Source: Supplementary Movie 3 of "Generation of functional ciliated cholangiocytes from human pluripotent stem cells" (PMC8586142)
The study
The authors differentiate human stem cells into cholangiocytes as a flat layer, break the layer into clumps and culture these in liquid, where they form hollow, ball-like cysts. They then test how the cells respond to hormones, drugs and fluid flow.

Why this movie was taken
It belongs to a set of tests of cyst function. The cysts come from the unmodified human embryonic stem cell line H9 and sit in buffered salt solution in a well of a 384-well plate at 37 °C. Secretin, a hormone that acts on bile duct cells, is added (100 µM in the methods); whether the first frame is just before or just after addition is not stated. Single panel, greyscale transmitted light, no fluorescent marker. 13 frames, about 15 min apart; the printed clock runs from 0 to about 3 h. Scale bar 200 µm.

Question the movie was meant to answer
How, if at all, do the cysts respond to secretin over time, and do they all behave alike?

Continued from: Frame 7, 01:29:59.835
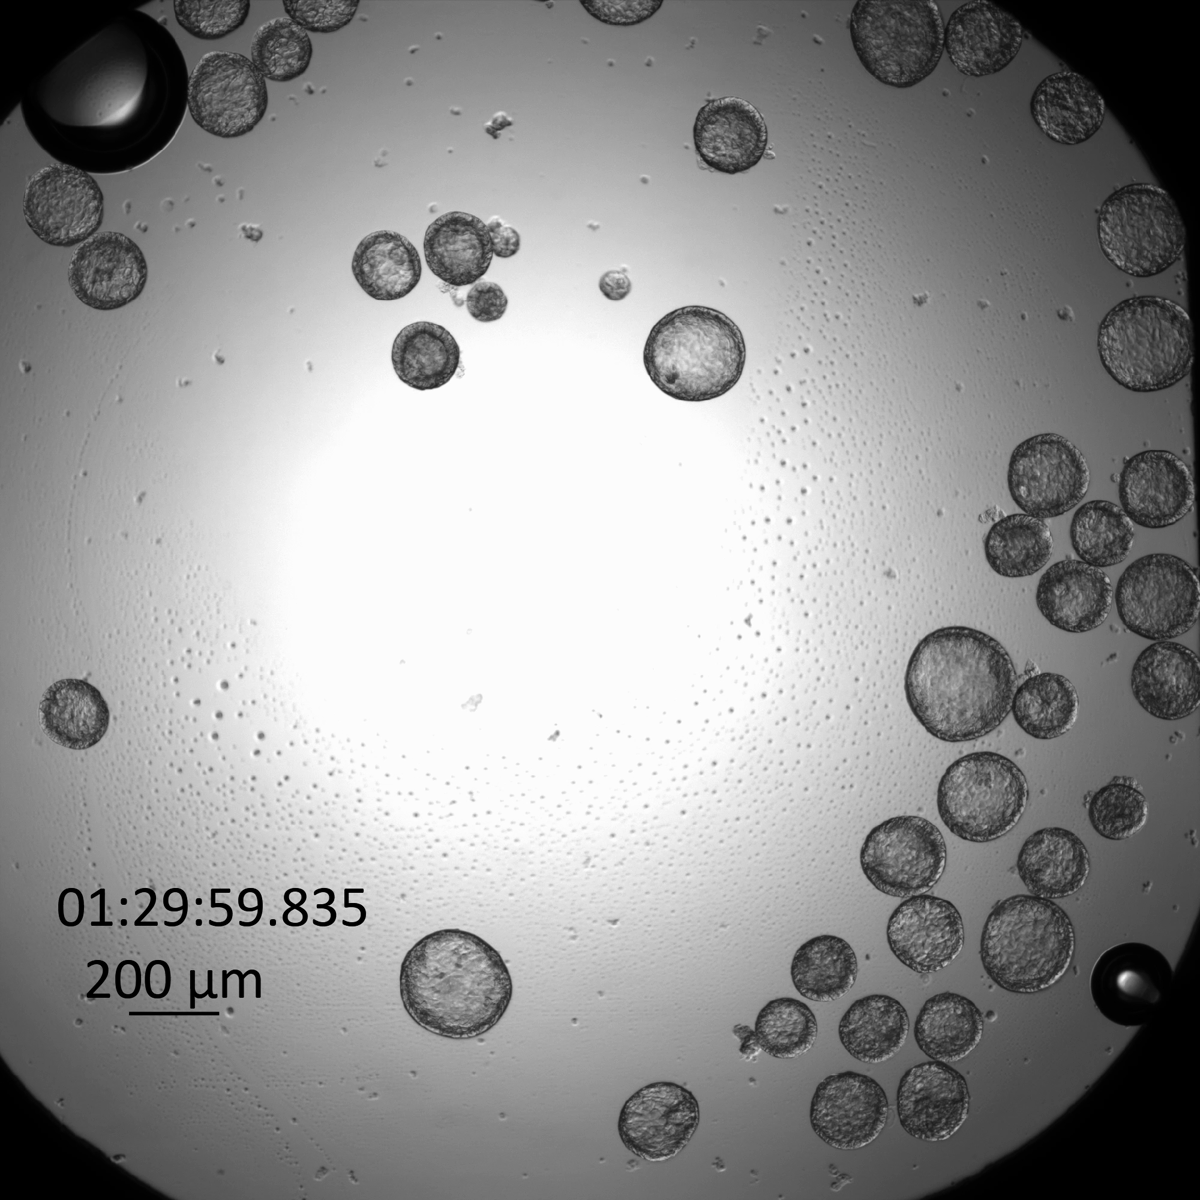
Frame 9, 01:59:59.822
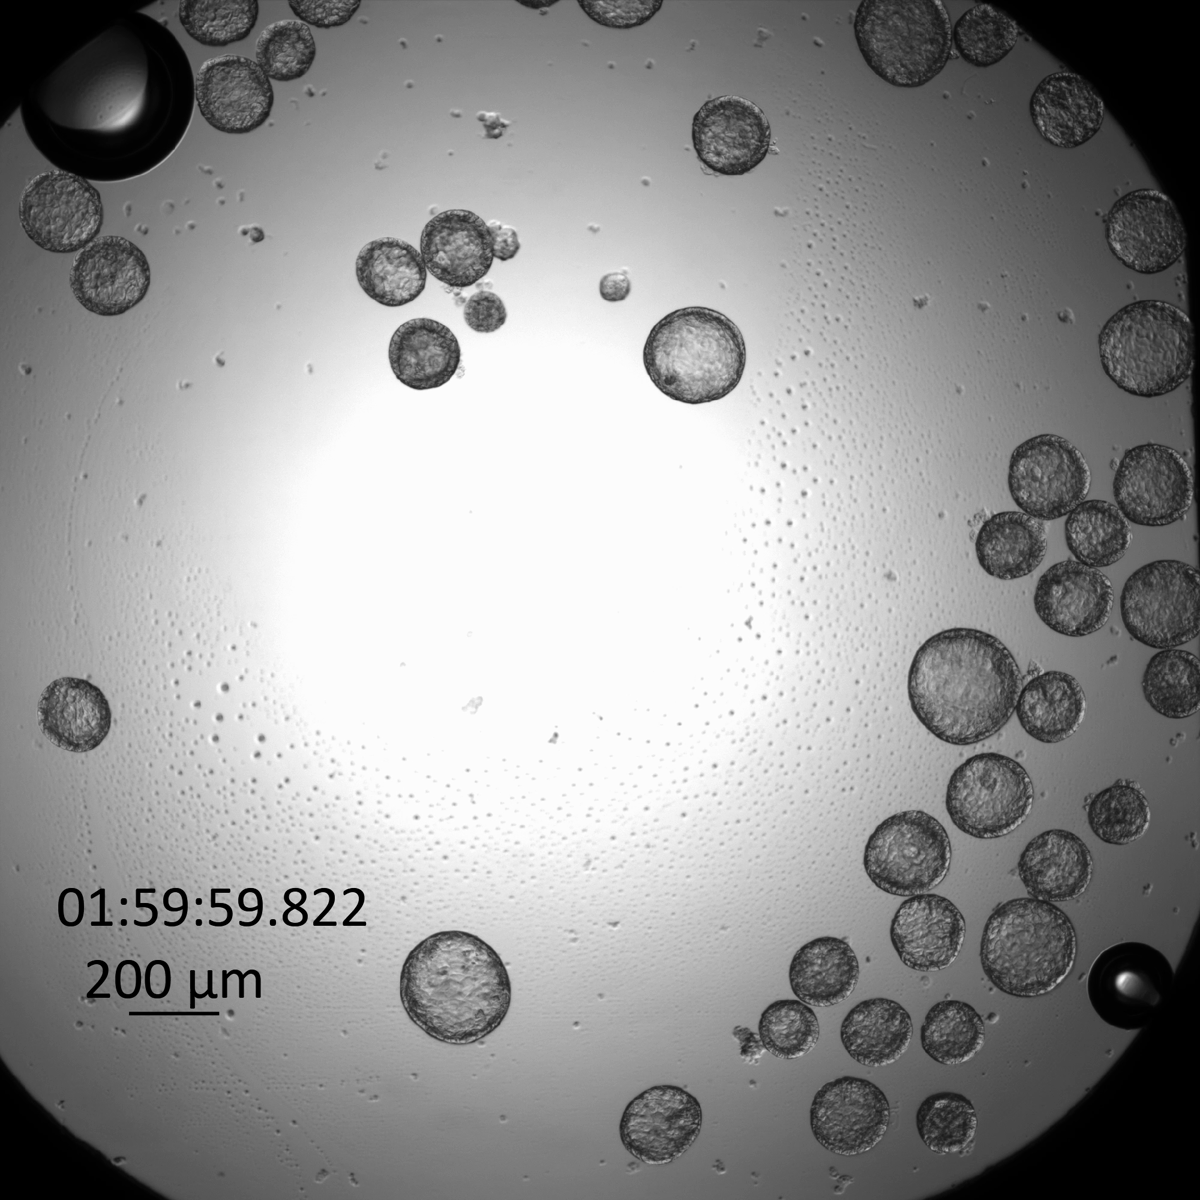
Some cysts keep filling while others now abruptly lose fluid, so the population is diverging. The clearest loss is in the lowest cyst of the lower-right group. It shrinks from about 165 to 130 µm, roughly half its volume, within one 15-minute interval, then holds that size as a darker, compact body. In the following interval a smaller neighbour of the large cyst at the upper-right edge narrows by nearly a fifth, and a large thin-walled cyst at the right edge narrows by about a tenth, losing over a quarter of its volume. Several others shrink by 5 to 7% in one step.

That loss is much faster than the preceding gains and too large for rolling. It probably reflects a breach in the epithelium or its junctions, which lets pressurised fluid escape while the wall recoils and thickens; no tear is visible, although fragments now cling to one side of the collapsed lowest cyst. Cell damage could also open the wall.

Meanwhile, the lower member of the cluster of three reaches about 160 µm, and its upper partner and the thick-walled cyst near the top also grow, supporting continued net secretion. The speck-bearing cyst barely changes. Failure is asynchronous, as expected if filling and wall strength differ between cysts.

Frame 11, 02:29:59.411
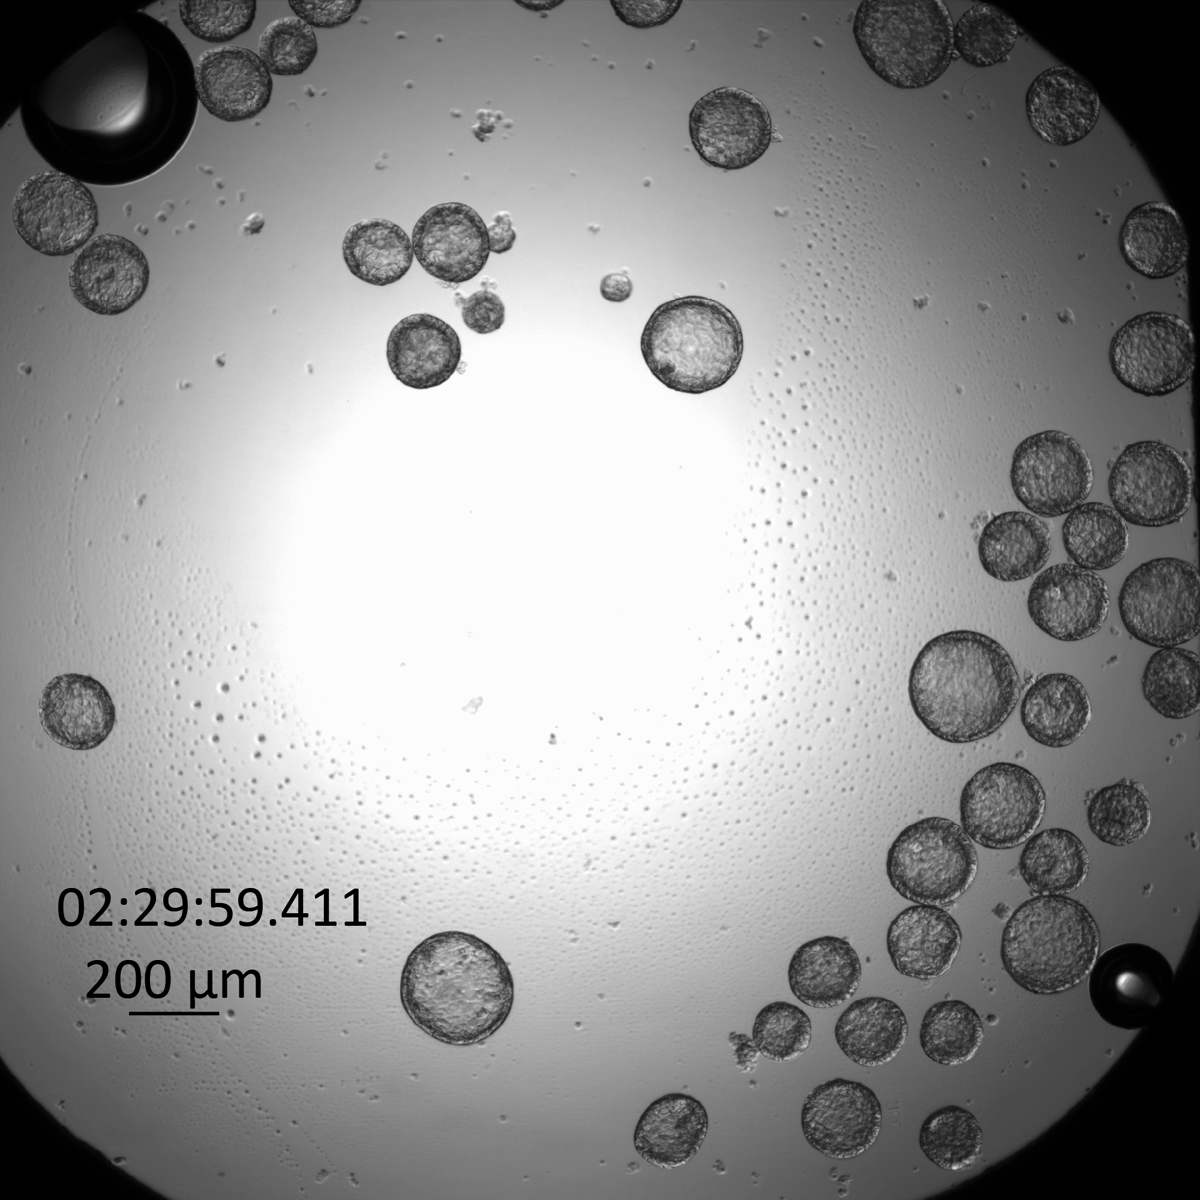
The population keeps diverging: several cysts continue to fill while others deflate. Filling is slow in the upper and lower members of the cluster of three, which widen by about 4%, and somewhat faster in the thick-walled cyst near the top, at about 5%. The speck-bearing cyst holds steady. The middle member of the cluster, pressed against its larger upper partner, now narrows by about 4%, so it has moved from stalling to slow loss. Continued net fluid entry in close neighbours argues against a bath-wide osmotic change driving the shrinkage.

Losses are again asynchronous. The right-edge cyst that had begun to shrink loses about another tenth in diameter, mostly within the first 15 minutes. Its lower neighbour shrinks by about 15%, mainly in the second interval, and both walls thicken as they recoil. The free cyst at the bottom of the well, beside the lower-right group, also narrows by nearly a tenth over the half hour, a slower loss that suggests a persistent leak rather than one burst. Local epithelial leakage probably outpaces secretion in these cysts, though no breach is visible.

The collapsed lowest cyst has stayed closed and regained a few percent in diameter. That hints at resealing and refilling, but a changed tilt could explain so small a gain.

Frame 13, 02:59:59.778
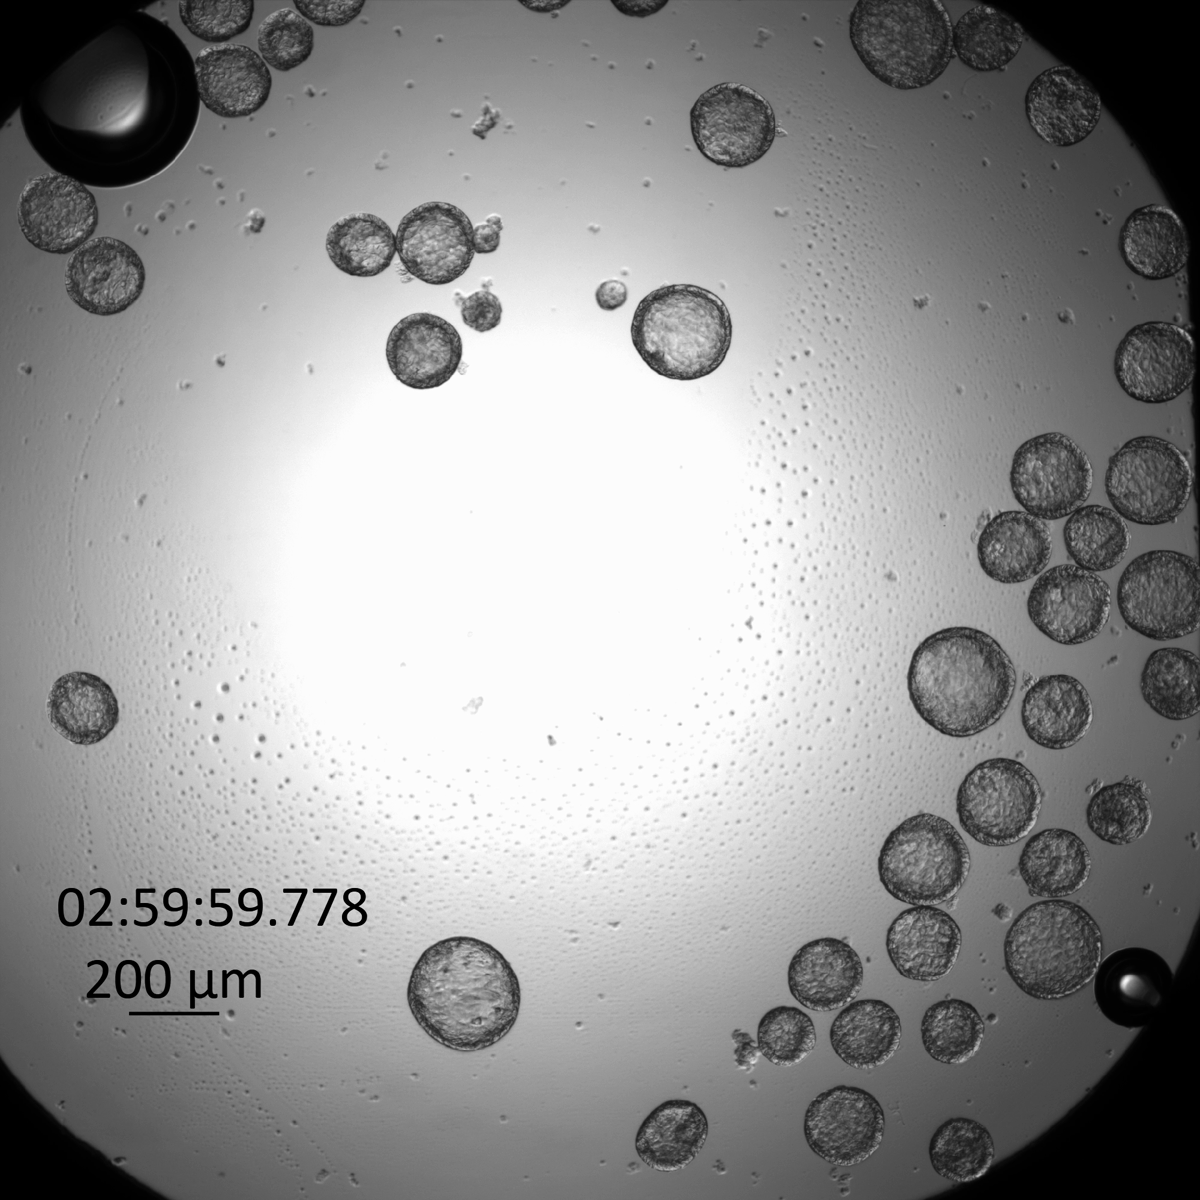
The population ends three hours split between cysts that still gain a little fluid, cysts that hold and cysts that lose it. In the cluster of three, the upper and lower members widen by another 2 to 3%, and the thick-walled cyst near the top by about as much. The lower member reaches about 169 µm, from 145 µm at one hour and 140 µm at the start, roughly 75% more volume overall if spherical.

The isolated cyst by the left edge, an earlier filler, now narrows by about 6%, and the upper cyst of the upper-left pair by about 5%, mostly in the last 15 minutes. That is roughly a sixth of their volume. The free cyst at the bottom of the well narrows by a further 6% and then steadies. Filling therefore does not guarantee retention; junctional leak or a small tear probably outruns secretion.

Collapse is not final either. The collapsed lowest cyst has widened by another 2 to 3%, about 8% since its collapse, and the collapsed neighbour of the large upper-right cyst has regained about a tenth of its diameter since its smallest size. Steady regrowth over several frames supports resealing and renewed filling better than a tilt does, although relaxation of a contracted wall could contribute. The large isolated and speck-bearing cysts barely change.

Slow, uneven swelling fits secretin-driven secretion, but without an untreated control the hormone's share remains unproven.

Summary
Each cyst is a closed cholangiocyte epithelium around fluid, so its size reports net fluid transport. In bile ducts, secretin raises cAMP, opens apical CFTR and drives chloride and bicarbonate export (PMC8303798), with water following. Here that fluid would be trapped in the lumen, provided the apical side faces inward, which these images cannot show.

Swelling began slowly. Typical diameter gain was about 1% at 30 minutes and 3% at 45, and nearly all cysts were larger by 1 h. Thick-walled cysts then pulled ahead, their walls thinning and cavities broadening. By 3 h the upper member of the cluster of three had widened from about 137 to 181 µm and the thick-walled cyst near the top from about 149 to 185 µm, each roughly doubling in volume if spherical. The large isolated cyst gained about 10% in diameter, the speck-bearing one less. From about 1 h 30 min, a growing number of cysts lost fluid, several within one 15-minute interval, probably through epithelial leaks. Most stayed smaller, but two collapsed cysts slowly regained size. By 3 h the population contained fillers, holders and shrinkers.

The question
The cysts do not behave alike. Nearly all swell at first, but many keep swelling while others hold or shrink abruptly. The 0, 1, 2 and 3 h frames show this best: the upper and lower cluster members and the top cyst fill, whereas the lowest lower-right cyst has collapsed by 2 h and two right-edge cysts have shrunk by 3 h.

The movie therefore answers the question only partly. It shows the timing and variety of volume change under secretin, but not that secretin causes it. There is no untreated control or certain pre-hormone baseline, and spontaneous filling remains possible. Growing bubbles also suggest that bath conditions may have drifted. In the study's forskolin movie, where cAMP is raised without the receptor, 14 measured cysts swell at a similar pace but more evenly, by 7 to 20% in diameter at 3 h, and none of them collapses in the first six hours. That fits a shared cAMP-driven route, but it is a different well and also lacks an untreated control. In other work, bile-derived cholangiocyte organoids also swelled within 2 h of secretin, and somatostatin reduced it (PMC7900156).

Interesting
Thick-walled cysts gain more than geometry predicts, but only late. Equal flux per wall area should add similar micrometres to each diameter, and at 1 h it does: about 5 to 6 µm in both groups. By 3 h nine cysts classed by eye as thick-walled have gained about 34 µm, against about 7 µm for the others, partly because more of the others leaked. Starting diameter alone predicts gain poorly. Inflated walls may secrete less, leak more or resist stretch. I am fairly confident of the difference, less of its cause. Tracking lumen volume in 3D, with CFTR inhibition and a tracer leak assay, would separate these.

Two collapsed cysts stay rounded and regrow by about a tenth in diameter over 45 to 75 minutes, suggesting that cholangiocytes may reseal after a breach and fill again. Hydra tissue spheroids inflate, rupture and reinflate in such cycles (PMC8664257), and some thick-walled cysts here might be earlier collapses refilling. Confidence is moderate for the regrowth, low for the cause, because no breach is seen. Dye in the bath, with faster imaging, would show entry and later exclusion.

A ragged body in the right-hand group looks smoother by 30 to 45 minutes, with debris beside it, and becomes a rounder, larger cyst by 3 h, growing from about 125 to 160 µm after its lobes disappear. It may shed damaged cells and restore a sealed epithelium, though rotation could explain the early smoothing. Confidence is moderate for the change in form, low for repair. Live/dead and junction markers would test it.

